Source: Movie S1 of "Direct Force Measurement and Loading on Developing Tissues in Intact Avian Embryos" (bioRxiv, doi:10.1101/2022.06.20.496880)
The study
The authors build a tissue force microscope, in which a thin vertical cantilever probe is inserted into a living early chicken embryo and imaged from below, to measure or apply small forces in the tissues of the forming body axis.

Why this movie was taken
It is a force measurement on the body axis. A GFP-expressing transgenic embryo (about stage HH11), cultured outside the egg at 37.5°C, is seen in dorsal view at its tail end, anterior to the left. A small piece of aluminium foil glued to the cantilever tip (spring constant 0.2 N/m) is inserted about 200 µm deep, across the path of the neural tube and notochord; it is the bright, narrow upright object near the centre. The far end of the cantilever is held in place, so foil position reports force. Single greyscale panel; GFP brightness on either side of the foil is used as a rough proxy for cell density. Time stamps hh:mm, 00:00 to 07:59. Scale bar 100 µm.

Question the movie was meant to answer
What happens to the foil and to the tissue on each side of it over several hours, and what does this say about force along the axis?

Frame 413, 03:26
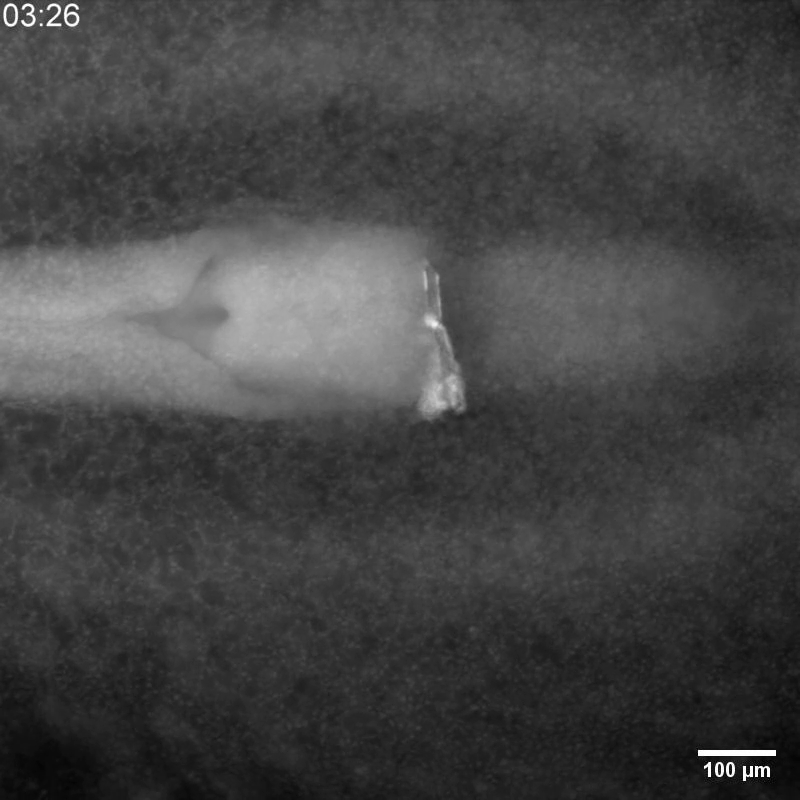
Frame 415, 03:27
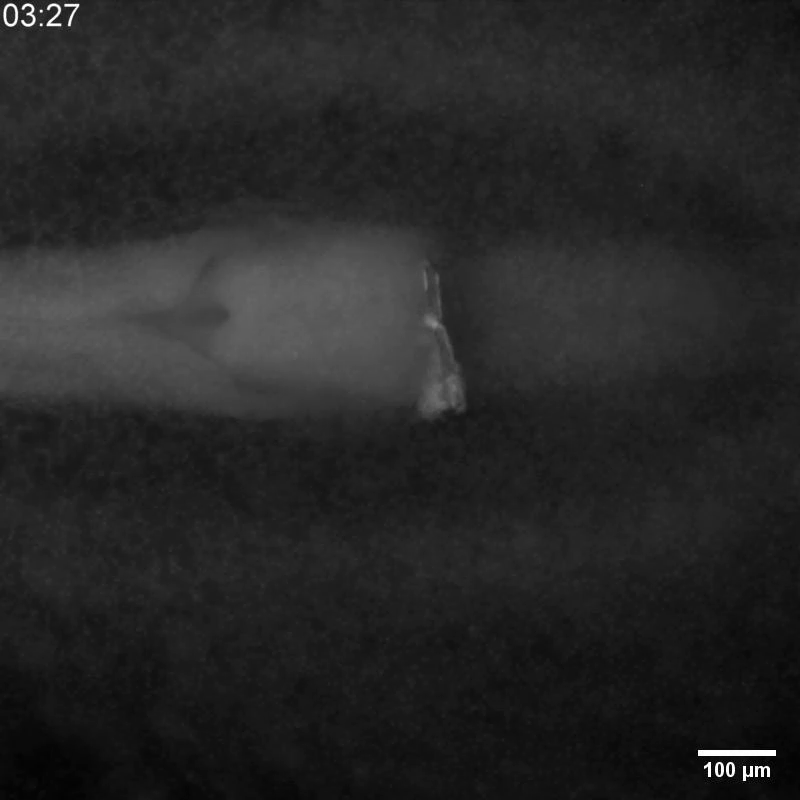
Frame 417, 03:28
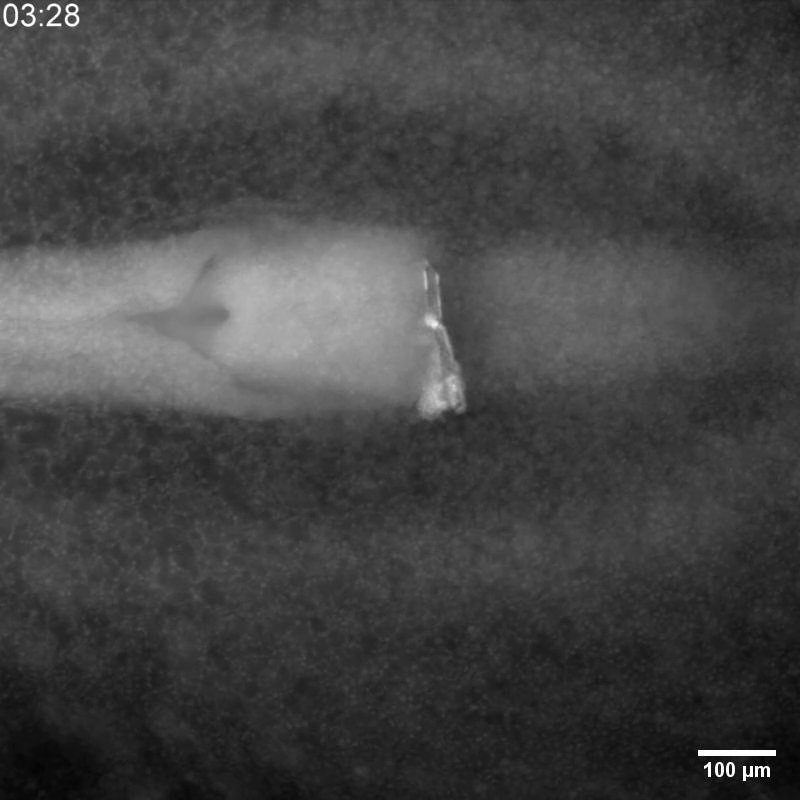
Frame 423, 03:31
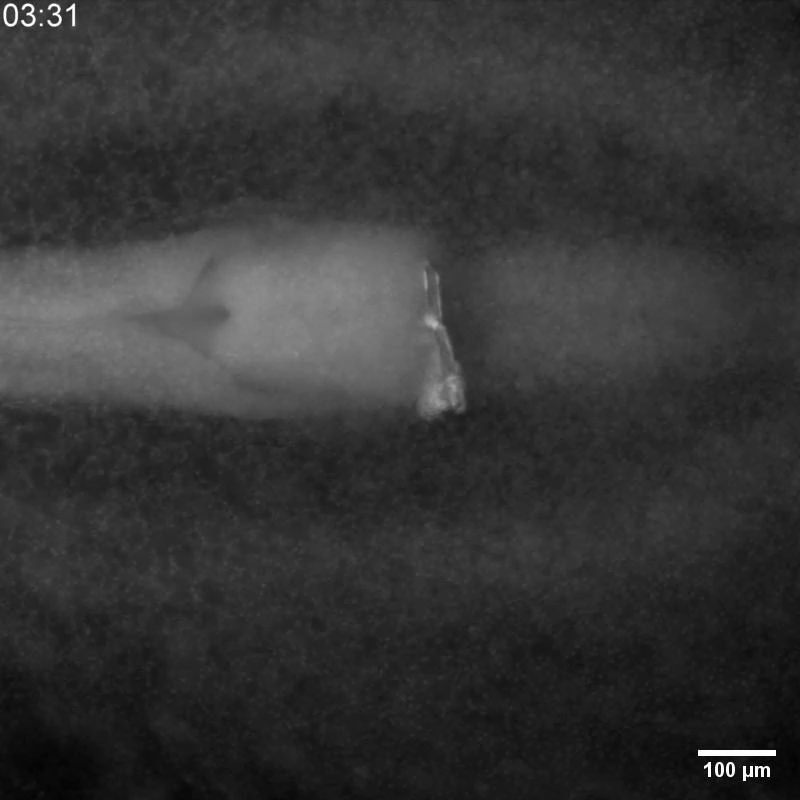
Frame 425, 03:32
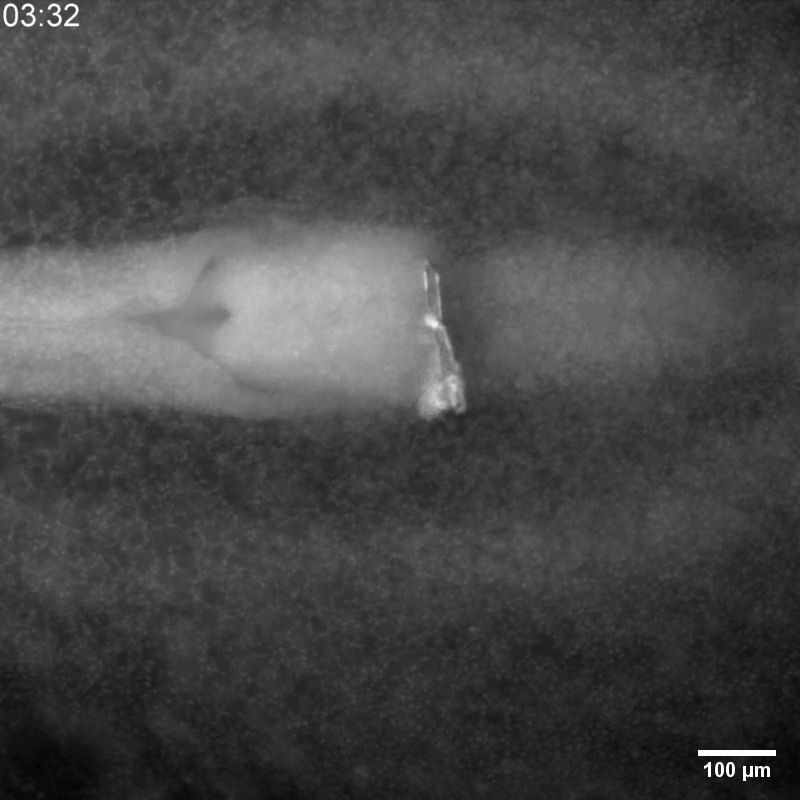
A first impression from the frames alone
The axis slides partly off the obstacle, so the force plateau may reflect shrinking, off-centre contact. Seen: at 00:00 the plate extends past both ends of the foil. By about 07:00-07:59 the margin on the side of the foil's bulky end has moved inward and leaves roughly 40 µm of foil outside the axis. The opposite margin overshoots the other end by several tens of µm. I judge that about a quarter of the foil's width no longer faces bright axial tissue (estimated by eye). The bulky end also dims, as expected if part of its light was scattered GFP from adjacent tissue. Inference: a flat net force then need not mean constant tissue stress. Stress over the remaining contact could still be rising, or the axis could be escaping sideways. Off-centre loading would also twist the cantilever, which a simple bending calibration misses. The notes describe the sideways drift but do not link it to how force is read.

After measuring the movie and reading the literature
Embryo axis drifts partly off its force sensor
In the one embryo filmed, the tail end slowly shifted sideways and narrowed over eight hours, so that roughly a fifth to two fifths of the foil measuring its push no longer faced bright axial tissue; whether this hides a still-rising push could not be tested.

What could not be tested comes first: this movie gives one embryo and one focal plane, so contact through depth, a wider foil and a shifted foil are all untested. None of the other three movies repeats the set-up.

The observation is real. At first the axis is 237 µm wide and overhangs both ends of a 198 µm foil by about 20 µm. Overlap is complete to about 2 h, then falls to 0.77 at 7 h and 0.68 at 7.8 h. Loss appears in 15 of 15 combinations of band and threshold (0.56-0.84 at 7.8 h). About 62 µm of the bulky end is then bare (32-86), and the opposite margin overshoots by 56 µm. The bulky end dims while the bead hardly does, consistent with less GFP light beside it, not proof.

The axis shifts 46-60 µm sideways while the foil moves only 4 µm, the other way. Tissue behind the foil and on the upper side moves the same way, from early on, which suggests a broad shift or bend. Against a rigid shift, the lower far field stays still; and the plate moves more than the piece behind it, so some local slipping is possible. An unblocked control also narrows unevenly in 3 of 4 rows, not the fourth.

The inference about force is weaker. The foil never quite stops (0.6 µm/h after 6.5 h), and the published curve also rises. If the bare strip carries no load, corrected final stress is 120-179 Pa rather than 101, and the slope after 5 h matches or exceeds that at 3-5 h in 14 of 15 cases. But using 5-7 h this holds in 3 of 15, and with half load on the strip in 2 of 15. So the last, least certain hour drives the effect. The greatest slowing also occurs with contact still complete. Contact loss makes late stress uncertain; it does not show that stalling is false.

Twisting is not supported. Foil ends advance together within about 0.35 degrees, with the wrong sign. The expected twist is small enough to be near the tracking error, and would hardly change the bead reading.

The paper uses foil area and quotes 10-20% error in contact area, without lateral drift. Its Fig. 1E shows the offset without comment; Figs 2, 3 and S3 do not address it. The nearest opened paper is the published version, PMC10259510; a later paper using the same method notes decoupling at small interfaces. What remains new is a measured overlap curve for one embryo: a modest measurement caveat.

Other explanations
1. True slowing of the push, strain elsewhere or declining embryo health; contact loss incidental to the curve. For: slowing is largely over before contact falls, and persists at 5-7 h in 12 of 15 corrected curves. About 65%, compatible with the geometry.
2. Axis escapes locally round the free foil end. For: plate moves more than the piece behind it, and tissue rounds the thin end. Against: drift from the start and in distant upper tissue. About 25% as main cause.
3. Optical change: plate rises, folds or defocuses, or side tissue dims. For: dim shelf at the bulky side and threshold-dependent edge (0.56-0.84). Against: patch tracking moves tissue, and absolute levels also lose overlap (0.76-0.84). About 15% for most of the loss.
4. Sideways foil or holder drift. Foil moves about 4 µm against 46-60 µm. Below 5%. Rigid dish drift: disfavoured, since the lower far field stays put.
5. Twist materially biases force: below 5%.

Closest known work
Nearest: PMC10259510, the published version (passages opened): same experiment, same fixed-area formula and same list of contact-area errors; adds that stalling with large deformation 'does not represent the normal condition'. Left as new: the measured fall of axis-foil overlap with time in this movie, absent from the passages read.
PMC11466625 (passages opened): tissues 'tend to decouple when the compressed interface between the probe and the tissues is small', so a foil covering axis and pPSM is used. Same concern; minutes-long compression, no overlap analysis.
PMC5896886 (passages opened): Xenopus explant force plateau attributed to strain in ventrolateral tissue. Same caution about plateaus; tension, different mechanism.
PMC10241863 (passages opened): membrane tension and convergence; no foil contact.
Searches 20-23, 28-30, 36 gave no report of an axis drifting off a force sensor. Xiong et al. 2020 was not retrieved or checked.

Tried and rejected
Stronger claim that contact loss removes the slowing: not robust to dropping the last hour or to half load. Material twist: ends within about 0.35 degrees, wrong sign, though the expected twist is near the error. Sideways foil drift: 4 µm. Flat plateau: track and Fig. 1F still rise. Splices or repeats: none found. First flow script failed, replaced in a check. Automatic foil ends became unreliable late (rows 234-449), so ends were carried by the bead. S2 axis drift: tissue tracking confounded by visible focus change.

